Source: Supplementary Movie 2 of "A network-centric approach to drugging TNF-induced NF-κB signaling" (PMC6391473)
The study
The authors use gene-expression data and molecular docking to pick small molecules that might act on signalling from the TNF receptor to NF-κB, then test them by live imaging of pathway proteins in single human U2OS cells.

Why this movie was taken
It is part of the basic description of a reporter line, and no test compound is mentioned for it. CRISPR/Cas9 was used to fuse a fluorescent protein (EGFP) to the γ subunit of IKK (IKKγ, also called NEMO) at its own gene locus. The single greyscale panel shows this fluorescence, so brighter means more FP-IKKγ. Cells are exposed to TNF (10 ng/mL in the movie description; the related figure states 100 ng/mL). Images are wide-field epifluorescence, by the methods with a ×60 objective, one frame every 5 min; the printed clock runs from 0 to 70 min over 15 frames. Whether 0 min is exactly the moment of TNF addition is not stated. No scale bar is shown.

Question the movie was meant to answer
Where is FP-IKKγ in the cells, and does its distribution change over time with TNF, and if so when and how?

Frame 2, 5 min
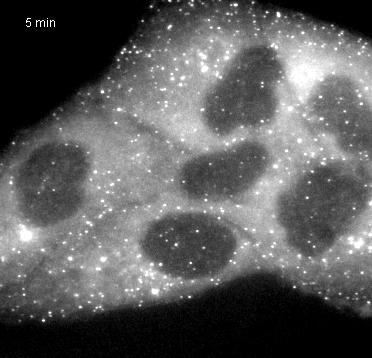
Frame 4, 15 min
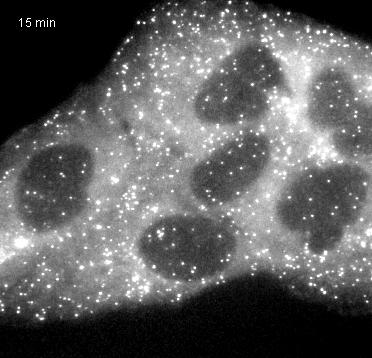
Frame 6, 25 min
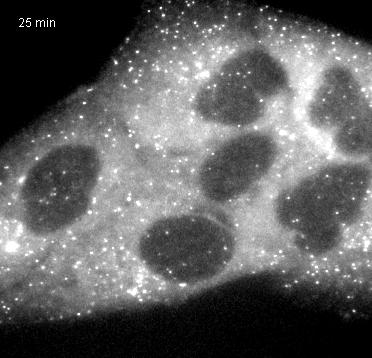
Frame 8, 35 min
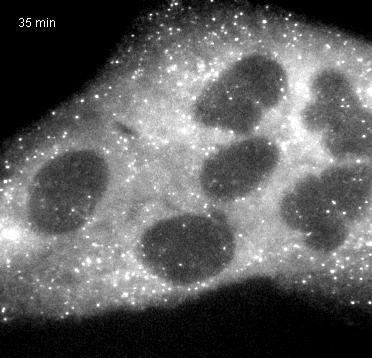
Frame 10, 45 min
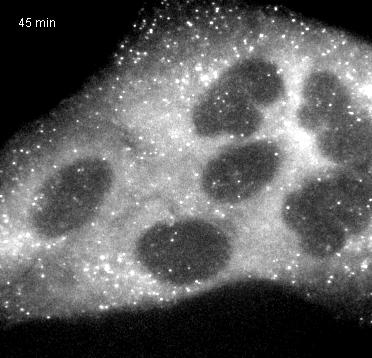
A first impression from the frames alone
Cells start recruitment together but end it separately: the lower-right edge holds its IKKγ spots, then clears late. Seen: spots appear in all regions by 5 min and are densest at 10 min. The lower-right edge still has many spots through about 40-45 min, then clears to almost none by 65 min. The cytoplasm between the nuclei empties mostly by 25-30 min, and the upper margin falls early but then keeps sparse spots to 70 min. Inference: assembly may be set by a shared input (TNF arrival), while dissolution is set locally by each cell or region, for example by receptor supply, deubiquitinase activity, internalization or cell thickness. Delayed but then near-complete clearing is a different decay shape from the early fall with a long tail, and pooling regions would hide it. Cell borders are not visible, so region cannot be equated with cell.

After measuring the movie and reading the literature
One cell edge may lose signalling spots late
After TNF, IKKγ spots appear across the sheet within 5 minutes and peak at about 10–15 minutes; one of four edge regions then drops to almost no spots by 70 minutes while the others keep roughly half or more, but in single-frame tests that difference is borderline and it could not be tied to one cell.

TNF makes IKKγ gather in spots near the plasma membrane, and the source paper reports that these dissolve within an hour. The first reader proposed that cells begin together but end separately, the lower-right edge holding its spots and then clearing late.

The tests that this needs could mostly not be run. Cell borders are not visible apart from one seam, there is no z-stack, and the only other movie shows a different protein. One cell-matched test was possible, counting spots over six nuclei, and it does not favour the claim: from 40 to 70 min the right-hand nucleus goes from 10 to 4, but the lower and upper ones each go from 9 to 2; two of the six outlines are unreliable late.

What is seen is narrower. All six regions gain spots by 5 min, with no detectable difference in onset, though 5-min sampling and small counts make this a weak test. One of four edge regions, the lower right, then drops from 14–18 spots at 40–50 min to 8, 6 and 2 at 60–70 min, while the upper margin goes from 54–60 to 40–54. The three largest late losses among 149 overlapping windows lie there. Artificial spots added to late frames are still recovered, so display noise alone does not explain it. Yet pooled frames count the same persistent spots repeatedly. In single-frame comparisons the difference from the upper margin is borderline or absent (p from 0.028 to 0.55), and the four edges together do not differ late. The cell also moves and its visible edge shrinks, and a region following it clears less sharply at one threshold.

The statement that this edge holds its spots longer fails against the other edges, which decay alike until 45 min. It outlasts only the interior. That contrast is measurable but cannot be assigned to different cells: the early-emptying strip beside the right nucleus and the lower-right edge lie on the same side of a seam, and the interior background is over twice as bright, so out-of-focus haze is a likely contributor.

Whether endings are timed locally therefore cannot be told here; receptor supply, deubiquitinases and internalization are untested. Figure 5b already plots single-cell counts with a common peak and varied tails, and later papers measure rise, decay and adaptation per cell. What is left is a regional difference in one movie. Z-stacks with marked borders over many cells would decide it.

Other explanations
1. A real, separately timed ending in one cell or region (about 15%). FOR: pooled comparisons, window scan, and a fixed box over the right nucleus falling 10→2. AGAINST: single-frame tests borderline; with outlined nuclei the upper and lower ones fall as much by 70 min; the strip in probably the same cell shows no late drop.
2. Movement or reshaping changes what the fixed region contains (about 20%). FOR: the right nucleus's left border moves about 20 px right (its right border is cropped), LR area falls from about 3500 to 2700 px, a region following it clears more gently at threshold 18 (10,9,10→8,6,3), and the left half empties before the right half. AGAINST: the right half, reaching the frame edge, also falls to 2; at threshold 22 the following region goes 9,7,9→3,3,1.
3. Local defocus (about 7%). FOR: LR spots widen from about 1.05 to 1.2–1.9 px and dim at 60–70 min, but with 5–12 fits. AGAINST: no consistent loss of edge or nuclear-border sharpness.
4. Noise, bleaching or scaling alone (about 3%). AGAINST: stable recovery of injected spots; they were of fixed brightness, so loss of dim spots is not excluded.
For edge versus interior: thickness and out-of-focus haze are likely but unproved; injected spots were in focus.

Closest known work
Nearest: PMC6391473, the source (opened in passages and Fig. 5): same line, single-cell spot counts with shared peak and varied tails; no regional analysis found.
PMC12334592 (opened in passages): endogenous EGFP-NEMO in U2OS, single-cell spot courses, time to maximum and adaptation time; cell-to-cell variability in receptor complexes contributes to NF-κB variability. Mostly IL-1 pulses.
PMC12831165 (opened in part): rise and decay rates, adaptation time and Fano noise per cell; IL-1.
PMC8294757: requested, not available; unverified.
Left as new: only a regional comparison within one TNF movie, with a borderline late difference.

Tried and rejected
Low-threshold counting (8 units) rejected: noise makes counts rise late everywhere. First nuclear segmentations unreliable; the third works for right, lower, centre and upper nuclei in the frames displayed, but leaks for left and upper-right late. My earlier reading that the right-hand cell clears as a whole, based on one fixed box, is withdrawn after the six-nucleus comparison. 'LR holds longer than the upper margin' rejected. Whole-field defocus rejected: nuclear borders stay sharp.

